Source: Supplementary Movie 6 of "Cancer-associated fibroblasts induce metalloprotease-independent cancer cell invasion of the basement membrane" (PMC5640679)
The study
The authors culture human colon cancer cells (HCT116) on one side of a de-cellularized mouse mesentery, used as a model basement membrane, and cancer-associated fibroblasts (CAFs) from a colon cancer patient, embedded in type I collagen, on the other side. They ask how the two cell types and the membrane affect each other.

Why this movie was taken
It is the late time-lapse of the untreated co-culture, in x/y (face-on) view; other movies show earlier times or the y/z side view. Three panels, apparently the same field split by channel: left, cancer cells expressing cytoplasmic GFP (green); middle, the mesentery seen by reflected light, without a stain (blue here, though the description says grey); right, CAFs from patient 1 labelled with a vital membrane dye (red). Two-photon confocal microscope. Imaging began after 5 days of co-culture and lasted 45 h, one frame every 15 min; the printed clock runs from 0 h to 45 h. No scale bar; whether it is one plane or a projection is not stated.

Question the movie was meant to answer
At this later stage of co-culture, what shape and movement do the cancer cells and CAFs show in the plane of the membrane, and does the membrane's appearance change?

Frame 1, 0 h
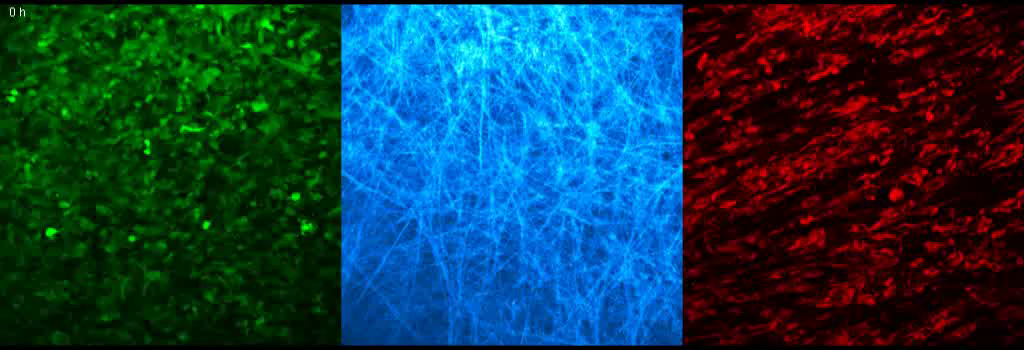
A basement membrane normally keeps an epithelium apart from its stroma: a thin laminin and collagen IV sheet, here backed by the mesentery's own interstitial collagen. Colon cancer cells have to cross it to invade, classically by digesting it with proteases. Fibroblasts can also remodel matrix by force, gripping fibres through integrins and pulling with actomyosin. This co-culture puts HCT116 cells and CAFs on opposite faces of a cell-free mesentery, so the movie can ask what each population, and the membrane, does after five days together.

The HCT116 cells already form a crowded, nearly continuous layer of short, irregular cells with no shared orientation; a few bright, compact ones could be rounding for division, dying or simply richer in GFP. The mesentery is still a dense mesh of crossing fibres with no obvious large hole, though reflection shows mainly fibrillar collagen and could miss small gaps or loss of laminin. It and the GFP layer both dim toward the same edge, so that gradient may be tilt or depth rather than thinning. The CAFs are mostly elongated and share one oblique axis, grouped in streams with sparse gaps between. Such alignment suggests mutual guidance or tension along the matrix, but one frame cannot show pulling, movement or invasion.

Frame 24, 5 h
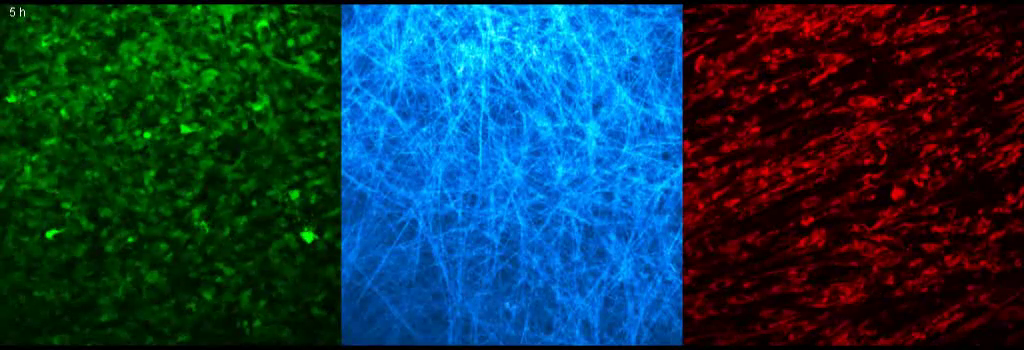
The two populations mostly hold their ground while changing shape locally. The CAFs keep their shared oblique axis and stream positions, and a broad group stays in place as its cells' outlines and thin processes shift. One CAF near the rounded cell takes on a long, curved shape, while the rounded cell itself stays round and nearly fixed. Such cells could be steadily pulling against a stiff matrix without travelling, but these frames do not measure force.

The HCT116 cells reshape and jostle within their crowded layer, with no shared direction. One bright cell stretches out within about 2 h to twice as long as wide and is still elongated at 5 h, so brightness alone does not mark division or death; it may simply hold more GFP. Another bright site, granular at first, becomes a compact bright body after about 3 h, perhaps a cell arriving or changing depth.

The main mesentery fibres keep their crossings and positions, and no clear hole opens. Reflection falls by about 5% across the whole field, in the bright edge as much as in the dim corner, which fits a focus or optical change rather than local matrix loss.

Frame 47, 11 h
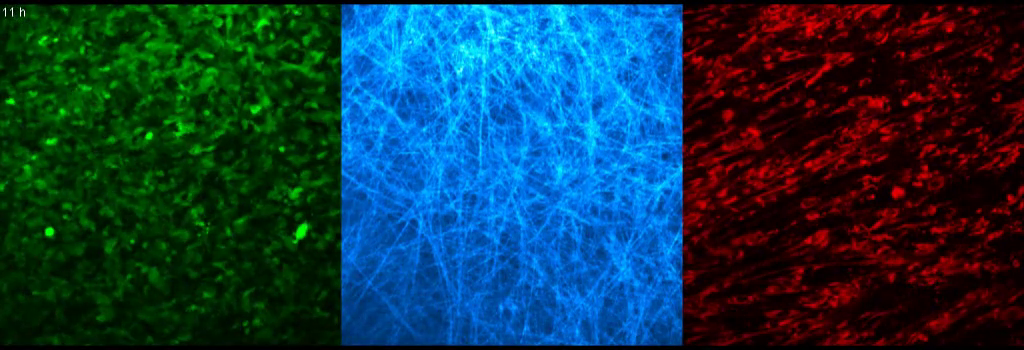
The CAFs keep their positions while their processes reorganise, so their streams read as finer parallel strands with somewhat clearer gaps, still on the same oblique axis. The long, curved CAF beside the rounded cell shortens and loses its hook by about 8 h, while another, upstream in the same sheet, draws in from a crescent to a compact body. Fibroblasts often extend and retract this way as adhesions turn over, so the cells probably renew their grip without migrating. A small focus change could also sharpen the strands.

In the HCT116 layer, an elongated bright cell becomes round by about 9 h and stays round at 11 h. No daughters appear, and two hours is long for ordinary mitotic rounding, so arrest, death or loosened adhesion are also possible. The compact bright body on the opposite side lengthens instead.

The main mesentery fibres keep their crossings and no clear hole opens, so this view gives no sign of large-scale tearing or digestion.

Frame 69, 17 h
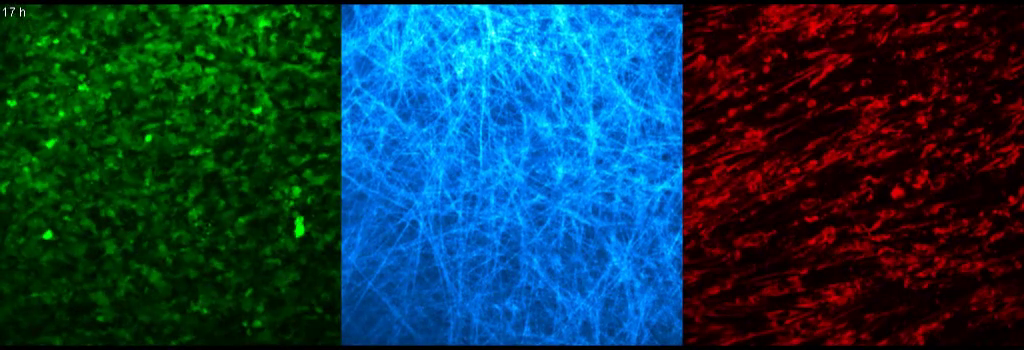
The CAF streams stay in place on the same oblique axis, but single cells travel through the sparse gap between them. One compact CAF crosses the upper gap along the shared axis, moving about two body widths between 12 and 17 h and keeping a mostly rounded body that is briefly drawn out at 14 h. It heads toward a second CAF at the gap's near end, which broadens at about 13 h, stretches by 14 to 15 h and reads as small compact bodies in a row by 17 h. Guidance by neighbours or collagen would explain why the movement follows the axis. The bright rounded CAF downstream hardly moves.

The HCT116 cell that was round at 11 h becomes irregular at 13 to 14 h and round again by 16 h, with no clear daughters. That weakens the death reading and favours repeated loosening of adhesion, although a small daughter could be hidden in the crowd. The large bright body on the opposite side is joined at one end by a small GFP body at about 15 h and becomes long and lobed, through contact, overlap or a retracting part of the same cell. In the emptying CAF gap, a group of HCT116 cells starts to brighten from about 12 h.

The mesentery's main fibres keep their crossings, so any pulling here causes no visible large-scale displacement or opening.

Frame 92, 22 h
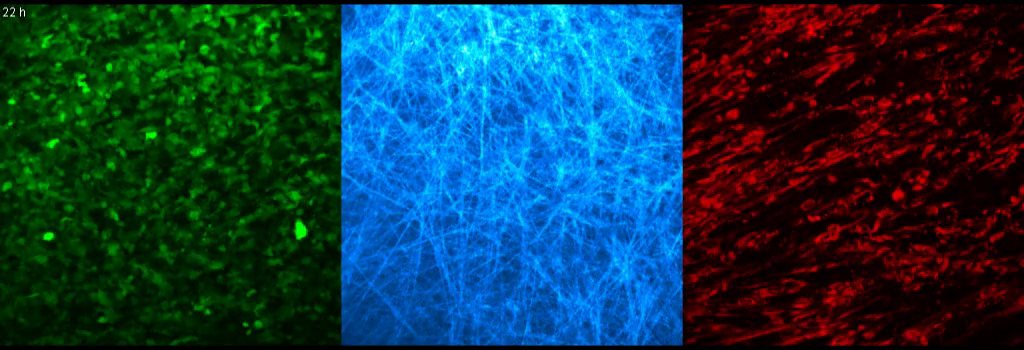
The CAFs clear out of the upper gap while the streams around it keep their axis. The compact CAF that crossed the gap reaches the body at its near end at about 19 to 20 h, and the two read as one by 22 h; contact, overlap or one cell gathering itself in are all possible, and fusion is not shown. The space it left stays empty, so the CAF-poor area grows by about a fifth between 17 and 22 h. In the stream below, a rounded, looped cell loses its outline by about 20 h and gives way to strands along the shared axis, probably by respreading beside its aligned neighbours, though leaving the focal depth would look similar.

In that same gap, the group of HCT116 cells grows brighter and covers more area. They could be cells reaching the CAF side, or cells on their own side shifting into focus; this face-on view cannot tell. Elsewhere, the large bright body shortens and broadens. The formerly round cell lengthens modestly from about 18 h and shifts by less than its own width, so its shape changes look reversible.

The mesentery's main fibres keep their crossings, so the reshaping on both faces still produces no visible opening.

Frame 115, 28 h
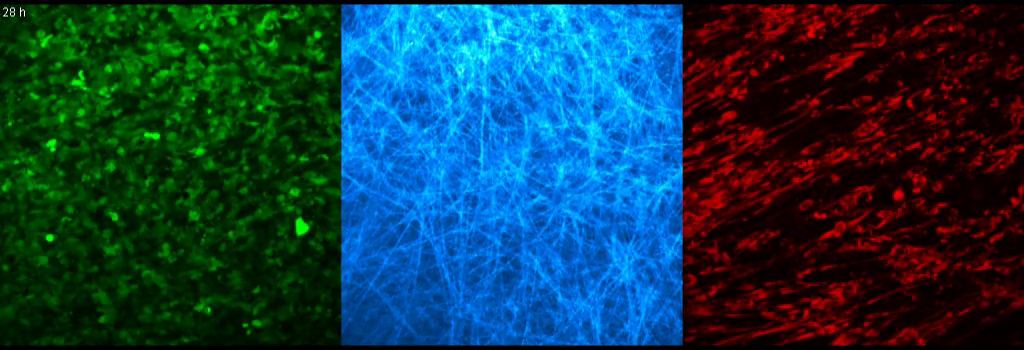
One CAF in a sparse gap of the sheet now shows short-range movement along the shared axis. It starts as a short, thick body, shifts toward a small rounded CAF body ahead of it at about 25 to 27 h, and by 28 h is a thin strand reaching that body, leaving the space behind it darker. Front extension with rear retraction would explain this, though partial loss from the focal depth could add to the thinning. Fine processes also become clearer across the same gap from about 25 h, parallel to the flanking streams, which fits guidance by aligned neighbours or collagen. The bordering CAFs barely move, so the sheet stays anchored.

The HCT116 cells still reshape in place: the large bright body becomes more compact and wedge-shaped and a central bright cell elongates. The bright group facing the CAF gap takes on a branched outline and keeps spreading in area, so its brightening is lasting rather than a flicker. None travels far.

The mesentery's main fibres keep their crossings, with no visible opening or alignment to the CAF axis.

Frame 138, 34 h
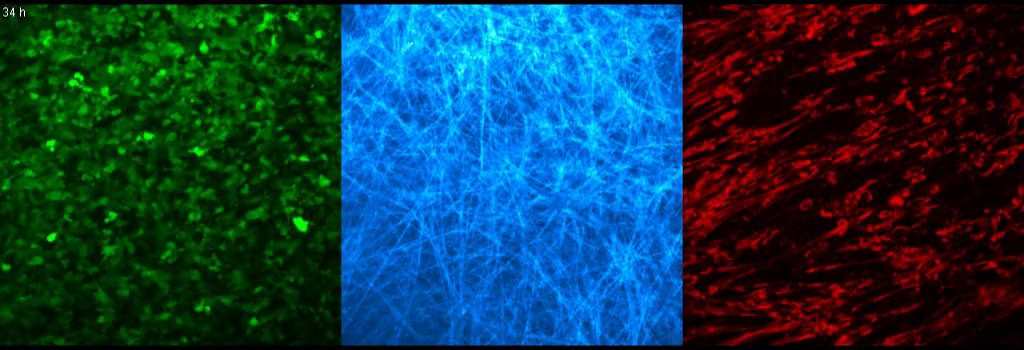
The CAFs consolidate existing contacts along the shared axis. At the border of the upper gap, a compact CAF body flattens from about 30 h and by 34 h forms a long, smooth edge. It runs into curved strands reaching a branched CAF across the gap, which stays fixed. Cells anchored at both ends and contracting along a free border often form such arcs, so tension is plausible but not measured. The gap gains about a tenth in area by 30 h and then holds. In the stream below, a clumped group becomes looped outlines by about 31 h, probably through bending or respreading, though a focus change could make membrane outlines clearer. The bright rounded CAF, almost fixed until now, dims at about 30 h and gives way to an elongated body more than half a cell width away, probably by respreading, or by a neighbour taking its place.

The HCT116 cells keep reshaping: the large bright body turns from a wedge to a compact, irregular form, and a formerly round cell lengthens by 34 h. A small bright body appears beside the central elongated cell at about 32 h, before that cell shortens.

The mesentery's main fibres keep their crossings, with no visible opening beneath the CAF gap.

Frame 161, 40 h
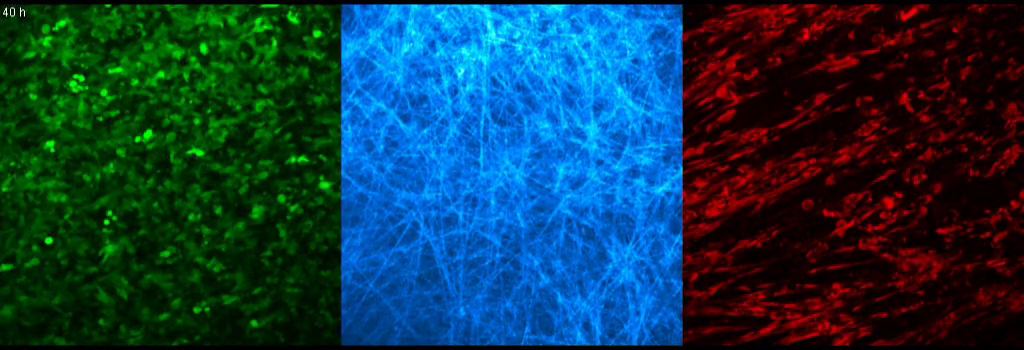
The CAF sheet stays anchored, and the curved edge along the upper gap lasts through this interval. The arc is most complete at about 35 to 36 h and at 40 h still runs as a thinner, continuous curve to the branched CAF, which becomes smoother and tapered. A border that keeps its curve for this long fits sustained tension between fixed ends, though force is not measured. A compact CAF at the gap's near end sends a pointed process into the space from about 38 h.

Among the HCT116 cells, the large bright body stretches out at about 36 h, shifts by roughly its own width within an hour, rounds to a smaller body and is gone by 39 h. Squeezing out of the focal depth would give this sequence; detachment or death could too. The central bright cell rounds up by about 36 h beside the small body that was already there. The two differ clearly in size, so this pair is probably not a fresh division. Elsewhere, an irregular cell gives way to several small round bodies, more suggestive of fragmentation.

The mesentery's main fibres keep their crossings, with no visible opening.

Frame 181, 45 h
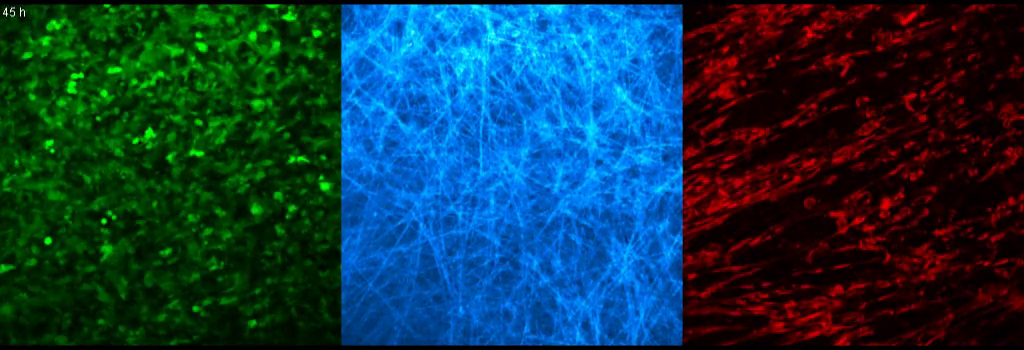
The CAF sheet ends the movie still anchored along its shared axis, with single cells giving up and remaking contacts inside it. The long arc on the upper gap's border parts from the border cells at about 42 h, while its far portion stays in place with the branched CAF, so the link that carried any tension there is lost. The pointed process at the gap's near end lengthens into a thin arc along the gap by about 42 h, then thins by 45 h, so it looks like a transient extension. A broad CAF body on the far border narrows from about 41 h into a fork with one arm across the axis, probably by partial retraction. A hooked CAF gives way to small round bodies, through retraction or fragmentation, while a ring-shaped cell downstream stays fixed.

Among the HCT116 cells, the central pair stays a large, irregular body with its small companion, which does not enlarge into a matching daughter; that speaks further against division. The small round bodies elsewhere persist without spreading, which supports fragmentation. The bright group in the CAF gap also persists to the end.

The mesentery's fibre crossings last to the end. This view therefore shows local reshaping without large openings; it cannot exclude small gaps, slow deformation in depth, or invasion.

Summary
HCT116 cells and CAFs occupy opposite faces of a mesentery whose fibres could be digested or pulled by CAFs. Over 45 h both populations reshape locally while the fibre network persists. The CAFs form an anchored sheet along one oblique axis. Single cells extend, retract and sometimes travel within it: one crosses a gap by two to three body widths at 12 to 19 h, another shifts along the gap at 25 to 28 h, and a smooth arc forms by 34 h, is still continuous at 40 h and breaks at about 42 h. The CAF-poor area between streams grows steadily, from about a third of the field at 0 h to nearly half at 45 h, and the upper gap opens mostly between 14 and 30 h.

The HCT116 cells stay a crowded layer without a common direction. One rounds by 9 to 11 h, turns irregular at 13 to 14 h and is round again by 16 h; a large bright body moves off and disappears between 36 and 39 h. Bright, compact cells roughly double by 45 h, and one bright group grows in the upper CAF gap from 12 h onward. The mesentery's main crossings remain throughout, so neither large-scale digestion nor tearing is seen.

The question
The movie answers partly. The CAFs are mostly elongated and co-aligned, with some rounded or looped cells; they change shape and a few cells move a few body widths, but their streams stay in place (0, 11, 22, 34 and 45 h). The HCT116 cells are short and irregular, and jostle or round up without visible collective migration (same frames). The mesentery's fibres show no hole of a cell's size, only a small uniform drift, and no realignment with the CAFs. The dim corner is about as bright at 45 h as at 0 h, but the brightest edge loses about a tenth of its reflection after 30 h, through tilt, focus or thinning. Face-on reflection cannot settle small gaps, laminin loss or invasion. The companion side view of this stage does show invasion: GFP cells accumulate beneath the membrane, covering about six times more area late than at the start, while the membrane persists as a layer. Without an untreated CAF-free control here, no membrane effect or invasion can be assigned to CAFs.

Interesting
First, CAF streams separate by gaps that widen from the first hours. The CAFs may be bundling through contractility and mutual adhesion. I am fairly sure of the gaps, which remain after allowing for overall dimming, and less of the cause, because focus could add to it. Tracking CAFs with a stable nuclear label in depth stacks, with and without a myosin inhibitor, would test this.

Second, the CAFs share an axis that the visible mesentery fibres do not; the fibres' weak preferred direction lies nearly at right angles to it. The CAFs may follow their collagen gel, tension or each other. The mismatch is clear; its cause is a guess. Imaging the gel by second-harmonic signal, and measuring CAF and fibre orientations at matched depths, would separate these.

Third, bright, compact HCT116 cells become commoner, and one lasting group lies where CAFs have cleared out. In the side view, bright GFP cells also gather on the CAF side, so some of these may be cells that have crossed into space between CAFs. Crowding, death, division or focus could also explain them, and I could not match the side view to an exact position in this field. In another model, breast cancer cells cross through perforations only once these outgrow the nucleus (PMC9498339), which may be too small to stand out among mesentery fibres. Depth stacks with a laminin label and a caspase sensor would distinguish these.

